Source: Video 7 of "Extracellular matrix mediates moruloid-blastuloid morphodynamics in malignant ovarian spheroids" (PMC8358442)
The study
The authors grow human ovarian cancer cells in suspension on non-adhesive dishes, where they form multicellular clusters, and ask how extracellular matrix relates to cluster shape and organization. They call solid clusters with a grape-like contour 'moruloid' and smooth-contoured clusters with a central cavity (lumen) 'blastuloid'.

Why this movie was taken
It belongs to tests in which matrix is digested with the enzyme collagenase IV. OVCAR3 spheroids, of the type cultured to the blastuloid stage (about 1 week), were pretreated with the enzyme (24 h in the methods); it was then washed away and filming began in serum-free medium. Bright-field, single panel, no fluorescent markers; grey levels show only optical contrast. The methods give 15 min intervals for 48 h for bright-field time lapses, but no clock or scale bar is visible in the frames supplied, so timing of this file is unconfirmed. A differently shaded rectangle at the upper left is not explained.

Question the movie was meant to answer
After the enzyme is removed, does the spheroid's outline or internal organization change over time, and if so, how?

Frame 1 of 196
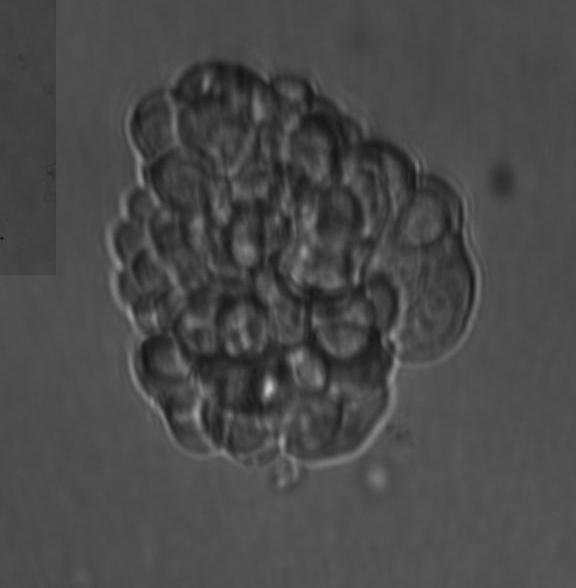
This is a free-floating cluster of OVCAR3 ovarian cancer cells, held together by cell–cell adhesions, with no dish surface to grip. In epithelial cysts generally, a basement membrane rich in laminin and collagen IV coats the outer surface; cells anchor to it through integrins, orient their apical faces inward and can seal fluid into a lumen behind tight junctions. Such a coat, with cortical tension, probably helps keep a blastuloid's outline smooth. Here collagenase IV has digested matrix and then been washed out, so the film asks whether the cells now reorganize, perhaps as they secrete and assemble new matrix.

At the start the spheroid looks moruloid despite its age: individual cells round up and bulge outward, giving a scalloped, grape-like edge, and the interior is packed with rounded profiles without one clear central cavity. That fits weakened matrix restraint, but no pre-treatment frame shows that a lumen was lost, and overlapping cells could hide a small one. The cells still cohere, so adhesion has largely survived the enzyme. One flank carries a much larger, smooth-walled, paler lobe, possibly a fluid-filled pocket or one very large, flattened or swollen cell; bright-field alone cannot decide.

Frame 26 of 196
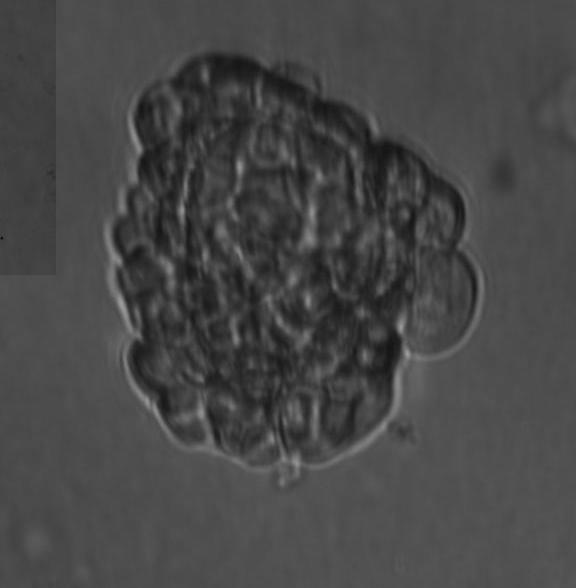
The cluster begins to organize around an inner compartment while hardly changing size: its width stays the same and its outline area grows only about 3–4%. The rounded interior profiles of the start give way by about frame 10 to a dark, crowded mass. A rounded zone with its own curved border then shows in the upper interior around frames 13–15, is lost among dark clefts at 17–18 and returns from frame 20. From there its lower edge moves down step by step and the interior brightens again. This sequence fits a small lumen starting to open, failing and trying once more as junctions recover from the enzyme, although no clear cavity is visible yet. Fusion of several small fluid pockets could look similar.

Compaction, in which cadherin junctions and actomyosin tension enlarge cell–cell contacts, probably helps, because the outline becomes less knobbed: the upper shoulder flattens while the opposite flank stays scalloped. A focus shift or rolling could contribute to the interior change, but not easily to this local smoothing.

The pale lobe shows less area and is pinched at its base as neighbouring cells crowd over its inner part; its nature remains unresolved. Whether new matrix drives any of this cannot be seen here.

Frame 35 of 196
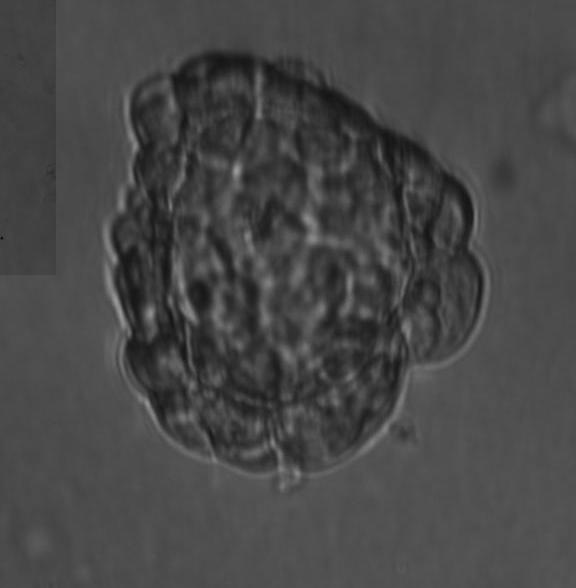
The cluster is separating into an outer wall and an inner compartment, probably as a lumen opens or reopens. The partial borders seen earlier spread down both flanks and join a curved lower border, so the inner zone is now almost fully enclosed. This happens progressively, with the ring largely in place midway and the right-hand border then moving outward. The outer outline hardly grows while the rim there thins, so peripheral cells are probably flattening and rearranging around the compartment. Ion-driven fluid secretion may help, as in other epithelial cysts.

The inner zone also becomes paler. Its polygonal outlines could be wall cells above or below a cavity, seen face-on, but a cell-filled core or a focus shift remains possible.

The upper-right margin smooths further, while the left stays scalloped. Rounded, cell-like profiles now appear in the base of the pale lobe, making an empty fluid pocket less likely, unless neighbouring cells simply overlap it.

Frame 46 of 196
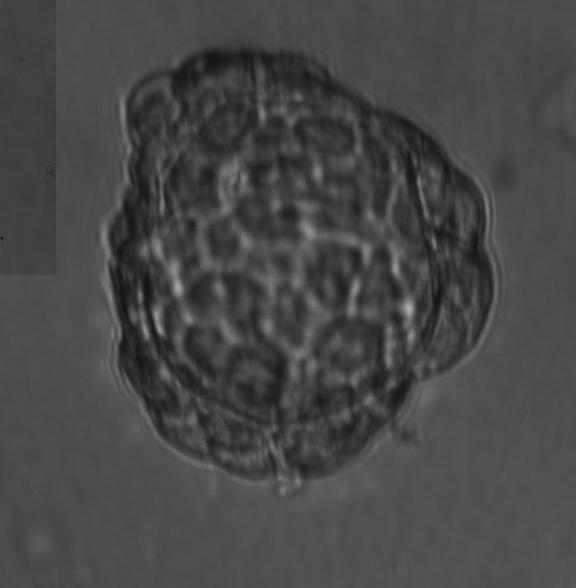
The inner compartment is expanding faster than the spheroid as a whole, which strengthens the case for an inflating lumen. Its border advances outward step by step on both flanks and more modestly below, making the compartment roughly a quarter wider at mid-height, while the outer outline bulges only slightly, mainly on the lobe side. The wall therefore thins, as expected if fluid pressure behind sealed junctions stretches peripheral cells, although cell rearrangement could also contribute.

Across the compartment, cells resolve into a mosaic of polygons with shared borders, clearest in the later half of the interval. This looks like an epithelial sheet seen face-on, probably a wall above or below the cavity. Better focus may sharpen it, and a cell-filled core is less likely but not excluded.

The pale lobe flattens into a broad crescent continuous with the wall, and its notches become shallower, suggesting that its cells are being drawn into the epithelium. The opposite flank's scallops also soften, so the outline is becoming more blastuloid, though still uneven.

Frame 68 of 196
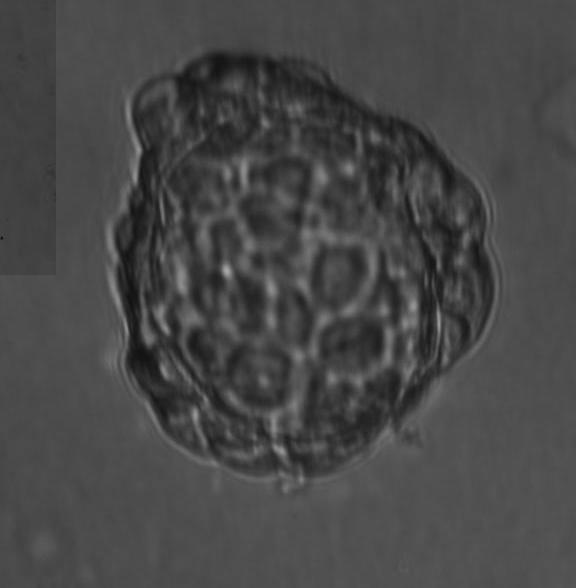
The compartment's expansion slows to a plateau and then starts to reverse, so the spheroid passes from filling to the first loss of pressure. The inner borders creep outward until about frame 56, adding roughly 5–8% to the width, and then hold steady through frame 66. If this is a lumen, fluid entry is by then balanced by leakage or wall tension. At frames 67–68 the balance tips: both flank borders move inward, and the whole outline loses about 5% of its area.

The polygonal mosaic persists, and several large lower cells can be followed while keeping roughly the same neighbours, even as the outline starts to shrink. This favours a cohesive epithelial sheet seen face-on, though it does not prove a hollow core. One upper-central cell shows a dark transverse band midway through; this could be a mitotic plate, but overlap is equally possible and no division is resolved.

The lobe's lower notch fills further up to frame 66, as expected while stretch flattens its cells, then begins to reopen as separate domes at 67–68. The opposite flank stays scalloped and the upper rounded knob persists, so smoothing is local, incomplete and apparently dependent on inflation.

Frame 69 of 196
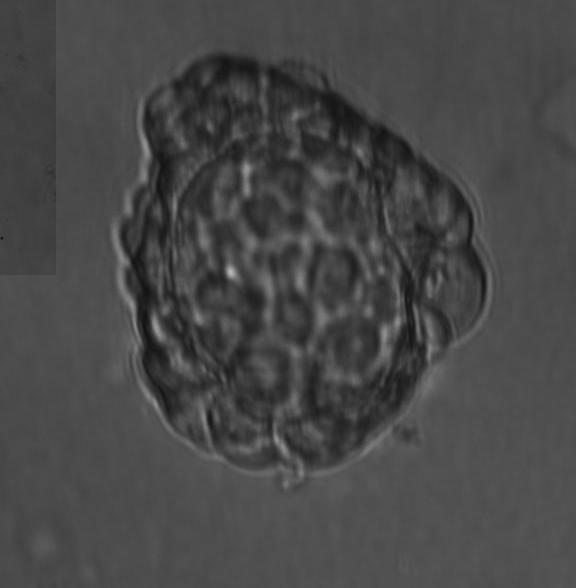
The deflation that began in the previous two frames now accelerates into an abrupt collapse, strong evidence that the compartment is a fluid-filled, pressurised lumen. In this one frame the inner borders move inward on both flanks, narrowing the compartment by roughly 15%, while the outer outline narrows only about 4% and loses about 8% of its area. Counted from frame 66, the lumen has lost nearly a quarter of its width over three frames (about 45 min, if the methods interval applies). The wall thickens, most clearly on the lobe side, as expected when stretched cells recoil. A leak that starts small and widens, perhaps under actomyosin tension, would fit this course; untreated OVCAR3 blastuloids also collapse partly or fully and then recover, with lumen contents lost in the collapse (PMC12590526). No breach is visible, and slight rolling or refocusing could exaggerate the change.

Much of the mosaic remains recognisable, with the large lower cells in roughly the same arrangement, so the epithelium stays cohesive.

As tension drops, cells on the lobe side bulge as separate domes with a reopened lower notch, and the opposite flank's scallops sharpen. The earlier smoothing there was thus at least partly reversible stretching by lumen pressure, not stable incorporation of the lobe.

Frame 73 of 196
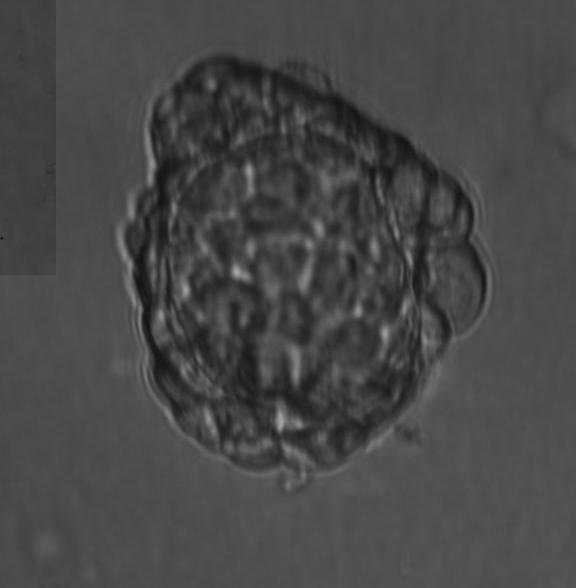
The spheroid stays partly deflated after its collapse, with no convincing refilling over these four frames (about 1 h at 15 min intervals). The lumen's border on the lobe side creeps outward slightly, but the opposite border drifts inward and the lower border rises, so the width changes by no more than a few per cent. Meanwhile the outer outline loses another 2% of its area. Either the leak is still open or fluid entry has not yet caught up with it; a small tilt could also shift the borders this way. Cells on the lobe side remain separate domes, as expected if pressure is too low to stretch them smooth.

The clearest local change is in the large round cell low in the mosaic. It loses its rounded outline midway as a dark cleft and a bright patch appear at its lower edge, then a narrow bright seam. Division, contraction or displacement out of the focal plane are all possible; no two daughters are resolved. Most neighbours above it keep roughly their arrangement, so the disturbance stays local.

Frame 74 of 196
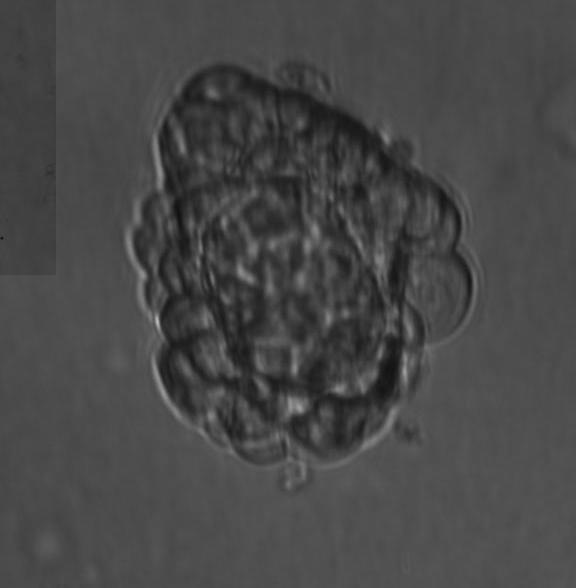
The spheroid deflates again within a single frame, and more deeply than before, so any reseal was at best temporary. The inner compartment narrows by roughly 30% and its upper border drops, while the whole cluster narrows only about 5%. The wall opposite the lobe roughly doubles in thickness. Fast fluid loss through failed junctions, with elastic or actomyosin-driven recoil of the wall, fits best; no breach is visible, and tilt or refocusing could exaggerate the change.

Cells that had been stretched thin along that flank and the lower margin round up into separate domes, returning the outline toward moruloid. This suggests lumen pressure, rather than stable reshaping, had been flattening them. The mosaic is crowded but partly recognisable, so the cells stay cohesive.

Because the second collapse begins from a smaller compartment than the first, a fixed bursting size is unlikely; a weakened seal or active contraction is probably involved. The disturbed lower cell could mark the leak, but that is a guess.

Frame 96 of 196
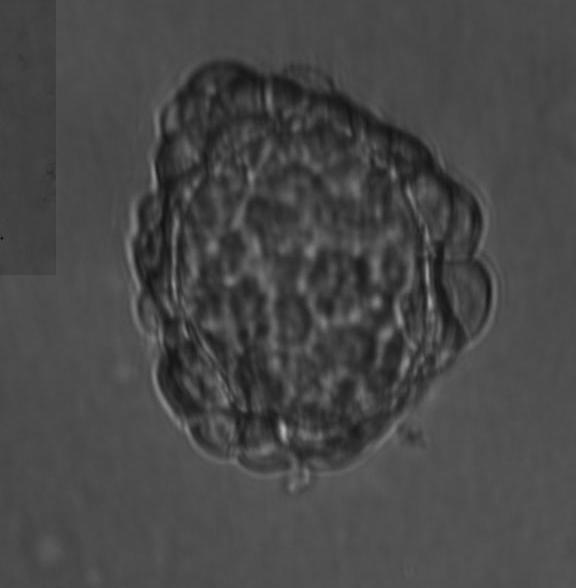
The spheroid reinflates over about 22 frames (roughly 5.5 h at 15 min intervals), so its epithelium has evidently regained a working seal. The compartment stays small and crowded at first, begins opening by frame 81, then widens steadily. It ends about 40–45% wider at mid-height, with its upper border risen toward the top of the cluster, while the outer outline widens only about 6%. Collapse in one frame against recovery over hours again fits a sudden leak, then junction repair and slow, probably ion-driven, fluid entry. The weakened seal suggested earlier was therefore not lasting damage.

The wall takes up the expansion by thinning on both flanks, its inner face drawn into a smooth, taut curve. The crowded mosaic spreads into broader polygons, as expected of a stretched sheet. The lobe is pushed outward and flattened into a shallower dome, yet its notches and the opposite scallops persist: lumen recovery precedes full smoothing of the outline. Whether new matrix contributes cannot be seen.

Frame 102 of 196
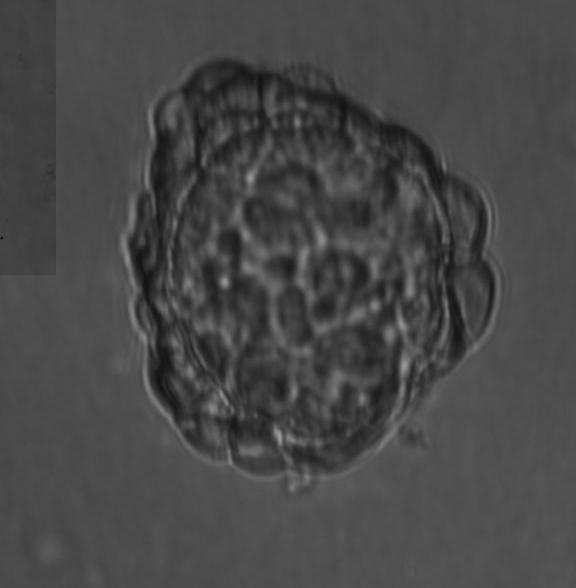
The lumen keeps filling without another collapse, so the epithelial seal is holding. The compartment gains about 8% in width, mostly on the lobe side, while the outer outline widens only about 2%, so the wall there thins further. Scallops along the flank opposite the lobe merge into longer, shallower curves, as expected if renewed stretch follows lumen recovery. The lobe's outer domes and the notch between them persist.

One wall cell beneath the upper lobe dome swells inward until it bulges into the lumen as a smooth, pale round body, clearest at frames 98–100. By frame 102 it is gone from this plane and a taut inner border runs in its place, accounting for much of the local widening. Mitotic rounding toward the lumen, common in other epithelia, is possible, but no metaphase plate or daughters are resolved. Reflattening, displacement out of focus or extrusion into the lumen also fit.

The mosaic cells largely keep their neighbours and gain clearer borders, perhaps partly through better focus.

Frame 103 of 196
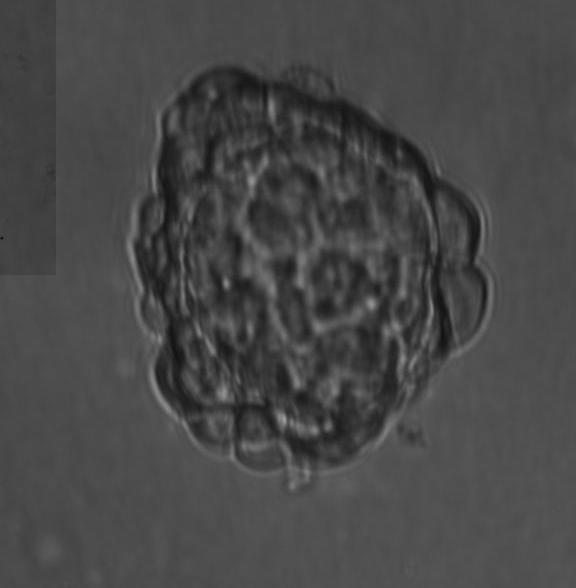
The spheroid deflates for a third time within one frame, so the seal that held through the slow refill has failed again. The lumen narrows by roughly 10% while the outer outline narrows only about 3–4% and loses about 6% of its area, and the wall thickens on both flanks. This collapse is shallower than the second, which suggests a smaller or more quickly closed leak, though the next frames could still deepen it. It begins from a compartment still more than 10% narrower than before the first collapse, so once again the lumen fails well short of its earlier size. A fixed bursting size is therefore unlikely, and local junction weakness or active contraction matters more. Junctions loosened by the rounded wall cell seen shortly before are one possibility, but no breach is visible.

As tension falls, the taut inner border opposite the lobe becomes wavy and broken, and cells along the lower flank spring back from one long curve into separate domes. Mosaic cells narrow and crowd, yet several keep their neighbours, so cohesion survives the loss of pressure.

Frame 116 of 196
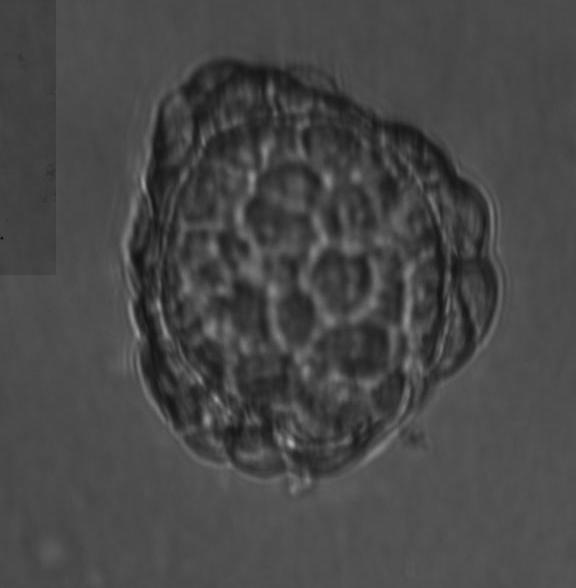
The epithelium reseals quickly after the third collapse and refills its lumen, so that leak was brief and did not deepen. The compartment is already widening by frame 105 and grows steadily to about 15% wider by frame 116 (about 3 h at 15 min intervals), slightly beyond its width before the collapse. The outer outline widens only about 4%, so the wall thins, most clearly opposite the lobe. Recovery from this shallower collapse takes less time than from the second, probably because less fluid was lost and fewer contacts needed repair.

With renewed stretch, the separate domes along the lower flank opposite the lobe merge again into one long curve. The lobe's domes also flatten, and its upper part blends into a newly bulging shoulder, so smoothing now involves both sides but remains uneven.

Face-on mosaic cells broaden and gain sharper borders, partly perhaps through focus. Several central cells keep the same neighbours throughout, so the sheet is restretched rather than rebuilt by cell mixing.

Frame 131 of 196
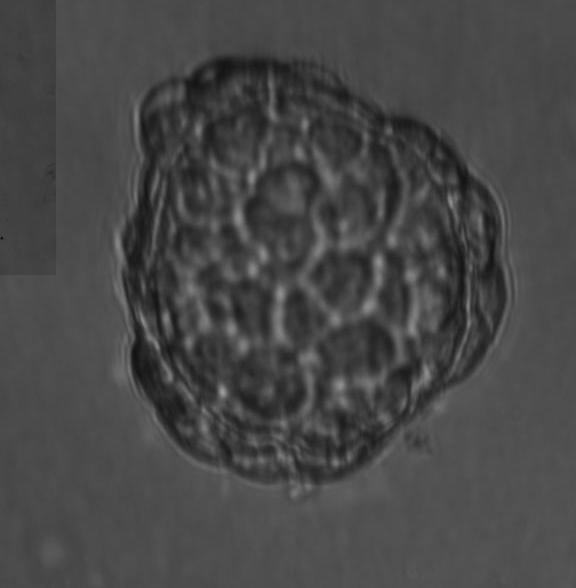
The epithelium keeps its seal and goes on filling the lumen, with no collapse evident. Over 15 frames (nearly 4 h at 15 min intervals) the compartment widens gradually by about 10%, mostly toward the lobe, while the outer outline widens only about 4%. The lumen now exceeds its width before the third collapse, so that width was not a fixed bursting limit. Junctions or cortical tension may have strengthened, or the wall may have become more compliant; bright-field cannot tell these apart.

The wall thins over the lobe, whose domes flatten toward one shallow curve, and the lowest domes merge into a smooth margin. Smoothing is still uneven: one cell at the upper shoulder opposite the lobe rounds outward into a distinct knob from about frame 121, and a notch remains lower on that flank. This cell may have weaker lateral adhesion or be rounding up.

Central mosaic cells keep their neighbours. A large lower cell becomes broader and rounder by frame 126, through spreading, swelling or better focus; no division is resolved.

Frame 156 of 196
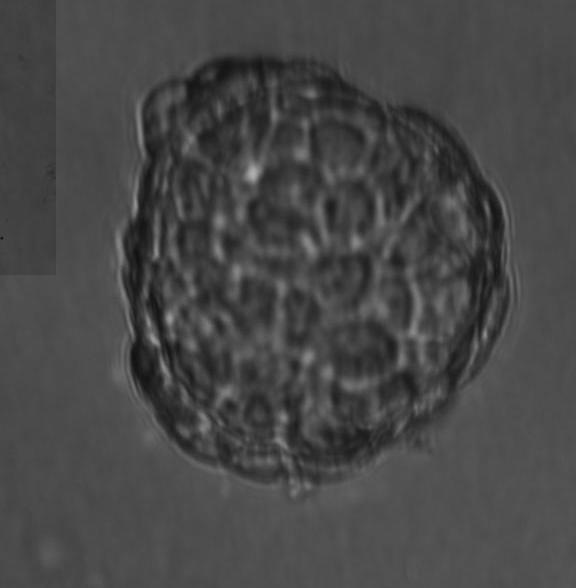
The spheroid holds its seal for another 25 frames (just over 6 h at 15 min intervals), with no collapse evident, and now changes mainly by remodelling its wall. The outer outline barely grows, while the lumen's border on the lobe side creeps outward, widening the compartment by roughly 5%. The lobe's wall thins and its separate domes merge into one nearly continuous curve, with a shallower notch above, probably because sustained stretch flattens those cells. The knob and lower notch on the opposite flank persist, so the form is closer to blastuloid but still asymmetric.

The large lower cell that had rounded up stays recognisable until frame 139, then is replaced by smaller profiles by frame 143. Division would fit this sequence, but no plate or daughter pair is resolved, and movement out of focus is possible. Central neighbours largely keep their arrangement. Near the lobe, a dark wedge and oblique border appear by frame 143 and the wedge later fades, suggesting a temporary fold or local contact rearrangement.

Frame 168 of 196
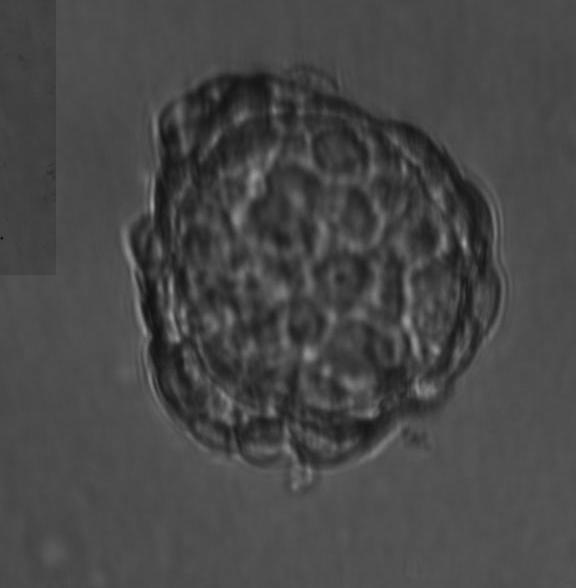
The lumen collapses a fourth time, ending the longest period without a major collapse, roughly 60 frames (about 16 h at 15 min intervals). A small warning comes first: at frame 160 the outline loses about 1.5% of its area in one frame, the lower and lobe-side borders step inward, and the loss is regained by frame 166. This fits a minor leak that closed at once. The spheroid then deflates over two frames, 167 and 168. The compartment loses about 10–12% of its width and more of its height as the upper and lower borders move inward, while the outer outline narrows about 5% and loses 12% of its area. A sudden leak with wall recoil again fits best; no breach is visible, and some tilt may contribute.

The wall thickens most at the bottom, where stretched cells spring into plump domes with a deep cleft between them. A knob pops out midway along the flank opposite the lobe, and the lobe's scallops return. Even hours of stretch therefore did not fix the smoother shape; any newly made matrix, not visible here, was insufficient to hold it without pressure.

Several central and upper mosaic cells keep their neighbours, so cohesion survives. The large lower cell on the lobe side loses its clear outline, perhaps through crowding or movement out of focus.

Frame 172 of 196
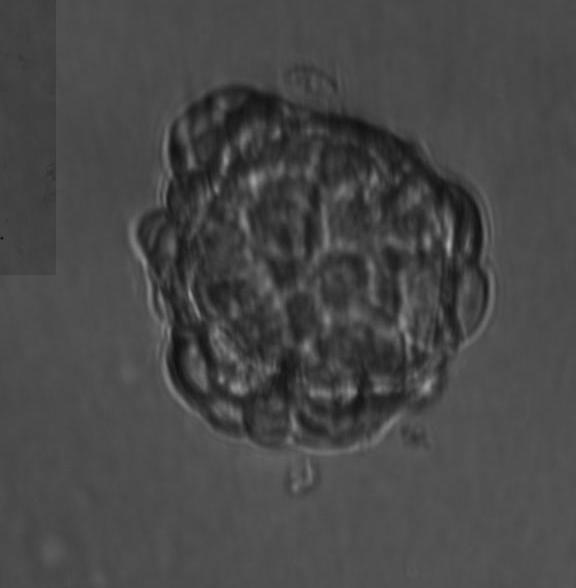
The spheroid deflates again before it has refilled, so the seal lost in the fourth collapse was at best briefly restored. The wall slips slightly inward by frame 171, when the outline has lost about 3% of its area, then retracts sharply within one frame. The lumen narrows by roughly another 10% and its lower border rises, while the outer outline narrows about 4% and loses a further 8% of its area. Small fragments just outside the top and bottom stay in place as the margin withdraws from both, so this is real contraction rather than drift. A second leak through incompletely repaired junctions, with recoil of the wall, fits best; no breach is visible. This stepwise loss resembles the first two collapses, where failure also recurred within a few frames.

Released from stretch, cells on both flanks and along the bottom round up into plumper, deeply notched domes, moving the outline back toward moruloid. The lower mosaic crowds, but several central cells keep their neighbours, so cohesion again outlasts pressure. A straight border sharpens beside a large upper cell before the drop, possibly a local contact rearrangement or fold.

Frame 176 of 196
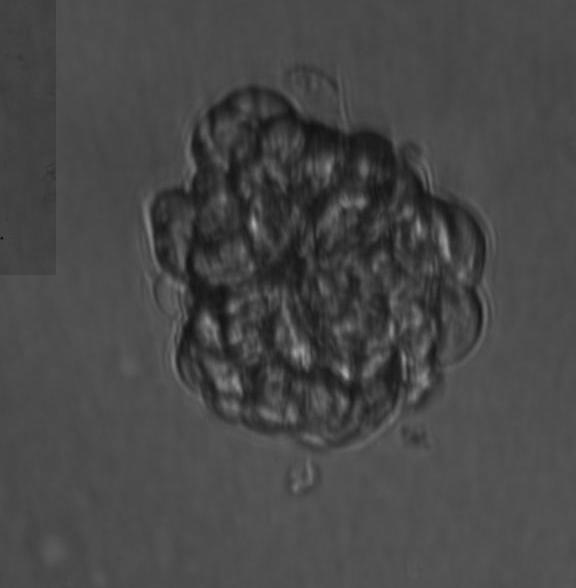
The spheroid keeps deflating until its lumen almost disappears, the deepest collapse so far and a near-complete return to moruloid form. It is also more drawn out: the wall retracts sharply by frame 173, then the flank opposite the lobe advances inward, leaving only a narrower compartment beside the lobe at frames 174–175. By frame 176 rounded cells crowd most of that space too, though a small slit could remain hidden. Sustained leakage with continuing actomyosin contraction would fit better than one brief burst, but neither is directly visible.

The outer outline narrows only about 5%, so the cells mainly fill the lost lumen by rounding and thickening. The smooth upper shoulder breaks into domes, and dark clefts converge near the centre, probably where the wall folds inward. Stationary fragments outside argue against drift.

Individual mosaic neighbours can no longer be followed, unlike in earlier collapses, perhaps because cells overlap. The cluster nevertheless stays together, so cell adhesion survives even as the lumen is nearly lost.

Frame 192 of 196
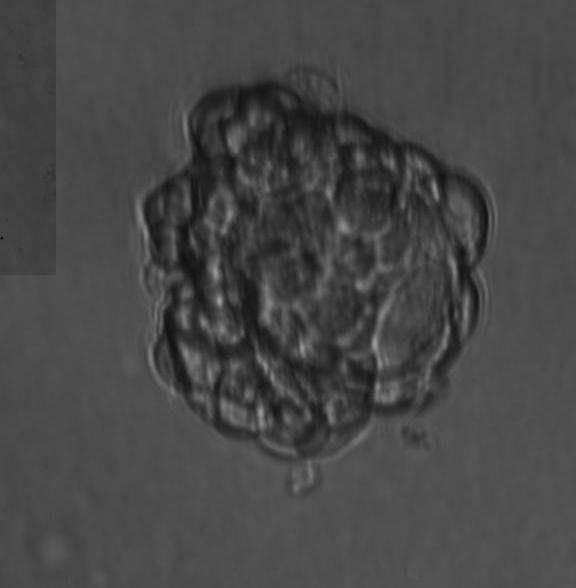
The spheroid regains its seal and reopens its lumen even after the deepest collapse, so the near-return to moruloid form was a reversible loss of pressure, not breakdown of the epithelium. The cluster stays packed through about frame 181, then opens over the next 11 frames (nearly 3 h at 15 min intervals). Cells separate first beside the lobe, where the last space had been seen, which suggests a hidden slit survived and served as the starting point. The compartment then spreads toward the opposite flank, where a curved inner border appears by frame 189, and comes to span over half the cluster's width while the outer outline widens only about 3%.

The dark central clefts fade as a polygonal mosaic returns, supporting an infolded wall that unfolds as fluid re-enters. A broad, sharply bordered cell reappears near the lobe, possibly the one lost from view earlier, though its identity cannot be traced through the collapse.

The upper shoulder beside the lobe bulges outward, but the opposite wall remains thick and scalloped, so lumen recovery again precedes smoothing.

